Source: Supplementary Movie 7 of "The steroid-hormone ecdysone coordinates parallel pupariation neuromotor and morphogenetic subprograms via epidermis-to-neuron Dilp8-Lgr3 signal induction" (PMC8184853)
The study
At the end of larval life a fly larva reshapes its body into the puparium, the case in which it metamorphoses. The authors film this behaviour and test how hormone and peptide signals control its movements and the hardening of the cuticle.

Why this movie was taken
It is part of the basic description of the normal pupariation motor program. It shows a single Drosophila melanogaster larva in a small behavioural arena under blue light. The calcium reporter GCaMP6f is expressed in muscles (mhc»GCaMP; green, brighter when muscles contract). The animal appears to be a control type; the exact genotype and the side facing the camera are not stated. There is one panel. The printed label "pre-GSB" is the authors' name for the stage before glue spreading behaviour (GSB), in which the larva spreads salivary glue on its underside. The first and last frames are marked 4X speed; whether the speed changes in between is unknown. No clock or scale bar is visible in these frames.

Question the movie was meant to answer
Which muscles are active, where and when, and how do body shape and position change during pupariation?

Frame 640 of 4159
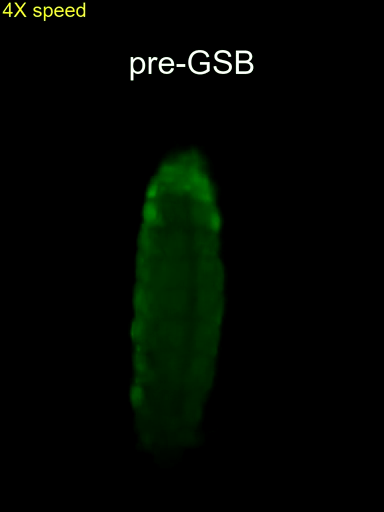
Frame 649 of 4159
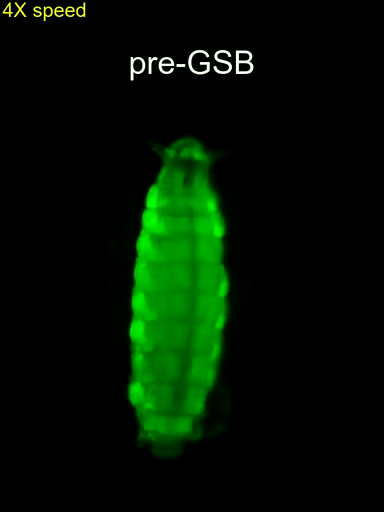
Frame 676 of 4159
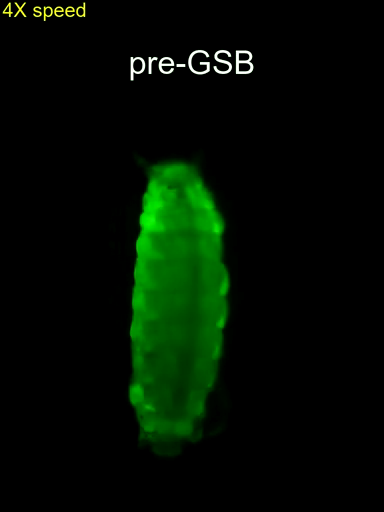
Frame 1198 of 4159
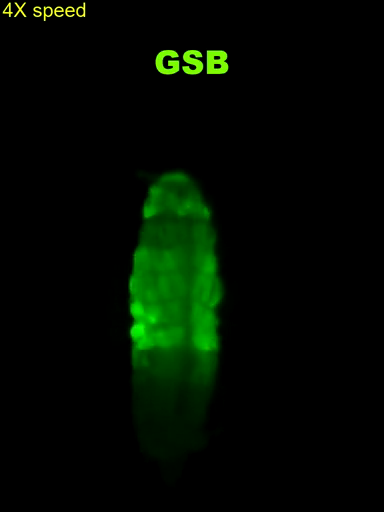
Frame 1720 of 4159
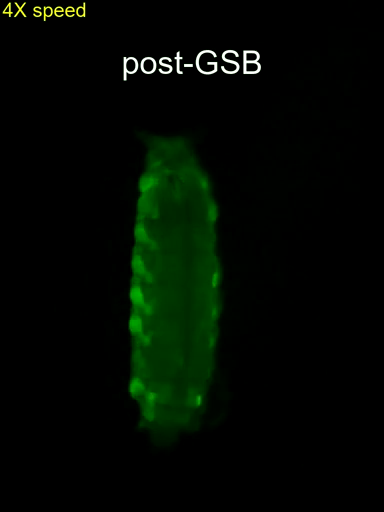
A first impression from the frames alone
Glue-spreading band runs tailward, stops at mid-trunk and comes back. A band on both sides moves tailward between 1189 and 1198, with a sharp rear edge on a segment border, then returns to the anterior trunk within about 14 frames. Tail segments never join at this step and look stretched. Forward and backward crawling waves normally travel in one direction along the body, so a wave that reverses midway implies a turning point inside the segmental circuit. Such a stroke could work fluid or glue along a limited length of the underside, but glue is not visible.

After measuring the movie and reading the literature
Glue-spreading waves shuttle along the front trunk
As a fly larva spreads its glue, muscle contraction moves back and forth over the front half of the body before reaching the tail, a pattern the authors already describe; the frames available are too far apart to follow any one wave turning round.

When a fly larva is ready to form its puparium it expels salivary glue and works it along its underside. Muscle calcium in this movie marks which segments contract. What I could not do comes first: with every seventh frame available, no single wave can be followed through a turn.

What is seen: in one larva and one excursion, a bright band on both sides of the trunk moves from 0.33 to 0.58 of body length over frames 1184-1198, and is next found at 0.50, 0.27 and 0.15. Its rear edge is sharp. The tail stays near rest (24-32 against 17) from 1191 to 1205 while the mid-trunk reaches 149; the tail joins at frame 1254. The first reader saw real activity in the right place.

The step to 'one wave that turns round' is weaker. From the recording rate, the 4X label and a time quoted for this video I infer about 2.8 s between kept frames. The paper gives about 3 s for one anterior wave. Bands in neighbouring frames may belong to different waves. In Movie 8 the peak jumps 0.57, 0.14, 0.53 in consecutive samples, with 3 turns of 6; Movie 3 gives 9 of 12 and 8 of 16.

Evidence against my reading should be stated. The main-movie path is smooth, with 1 turn of 4, which unordered positions would match only about 9% of the time. My first count for one Movie 3 window was too high and has been corrected. A strobe test on Movie 5 was uninformative. I therefore put several waves at 55-60% and a single slow reversing contraction at 25-30%.

The biology is in the source paper in either case. It states that peristaltic movements propagate forwards and backwards, starting from A2, and slowly progress to posterior segments over 11-12 waves that spread glue, and it cites this movie. Fig. 5b shows the glue front stepping tailward. Other figures that show muscle calcium give whole-body traces only. The nearest later paper opened, PMC11059401, also links abdominal peristalsis to glue spreading.

Bands recur in 2 of 2 other GCaMP larvae; absence in mutants was untested because the mutant movie opened has no calcium signal. Mechanism, circuit turning point and effect on glue in this larva are untested. Full-rate segmental kymographs would decide: a gap between waves, or two separate onsets, would refute continuous reversal. For a scan this is a correct but ordinary part of a described programme.

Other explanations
1. One slow contraction that turns round at mid-trunk (first reader's reading). For: smooth positions with a single turn, 1 of 4. Against: each leg would take about 5.6 s if the inferred timing holds, slower than the stated ~3 s wave. About 25-30%.
2. Two separate waves, one tailward ending at mid-trunk and one headward starting there. For: the text has movements propagating both ways from A2. Against: nothing at this sampling; it cannot be separated from rival 1 and overlaps with the best explanation.
3. A wave that goes on to the tail in muscles hidden from this side. Against: tail stays at 24-32 from 1191 to 1205, though whole-body events light it from the same view. Not fully excluded. About 5%.
4. Drift, focus or splicing. Against: the band moves about 73 px while the body shifts far less, and bands recur in 2 of 2 other GCaMP larvae. Below 2%.

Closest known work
Nearest: PMC8184853 (source, opened by passages and figures). Same movie; reports forth-and-back waves from A2 with progressive tailward reach. Left as new: only whether a single wave reverses continuously, which I could not test.
PMC11059401 (opened by passages): 30-60 s of abdominal peristalsis spreads the glue; waves called posterior-to-anterior; no muscle calcium or mid-trunk turning in the passages read.
PMC4637366 (opened by passages): forward and backward calcium waves in the isolated larval nervous system, still produced after end segments are ablated; not pupariation.
PMC8331185 (opened by passages): pupal ecdysis muscle imaging; waves reverse direction between phases; later stage.
PMC4829418, PMC6572865: seen in search results only.

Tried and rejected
Strobe test on Movie 5 (does coarse sampling turn fast cycles into slow smooth strokes?): uninformative. The row tracker was noisy even at the finest step (28 turns of 44), and coarse steps gave too few points. The periods from autocorrelation (40 file frames early, about 50-65 later at most rows, peaks only 0.23-0.60) are moderate evidence, and that movie's frame rate is not established, so they were not converted to seconds.
Turn counts in Movie 3 from a check: replaced by the trunk-only counts of; one fell from 12 of 17 to 8 of 16.
Linking bands frame to frame for wave speed: rejected as under-sampled. Fixed reversal segment: not measurable; the rearmost peak was 0.58 (main), 0.65 (Movie 8), 0.62 and 0.76 (Movie 3 windows).
Mutant control by GCaMP: not available in the opened movies.

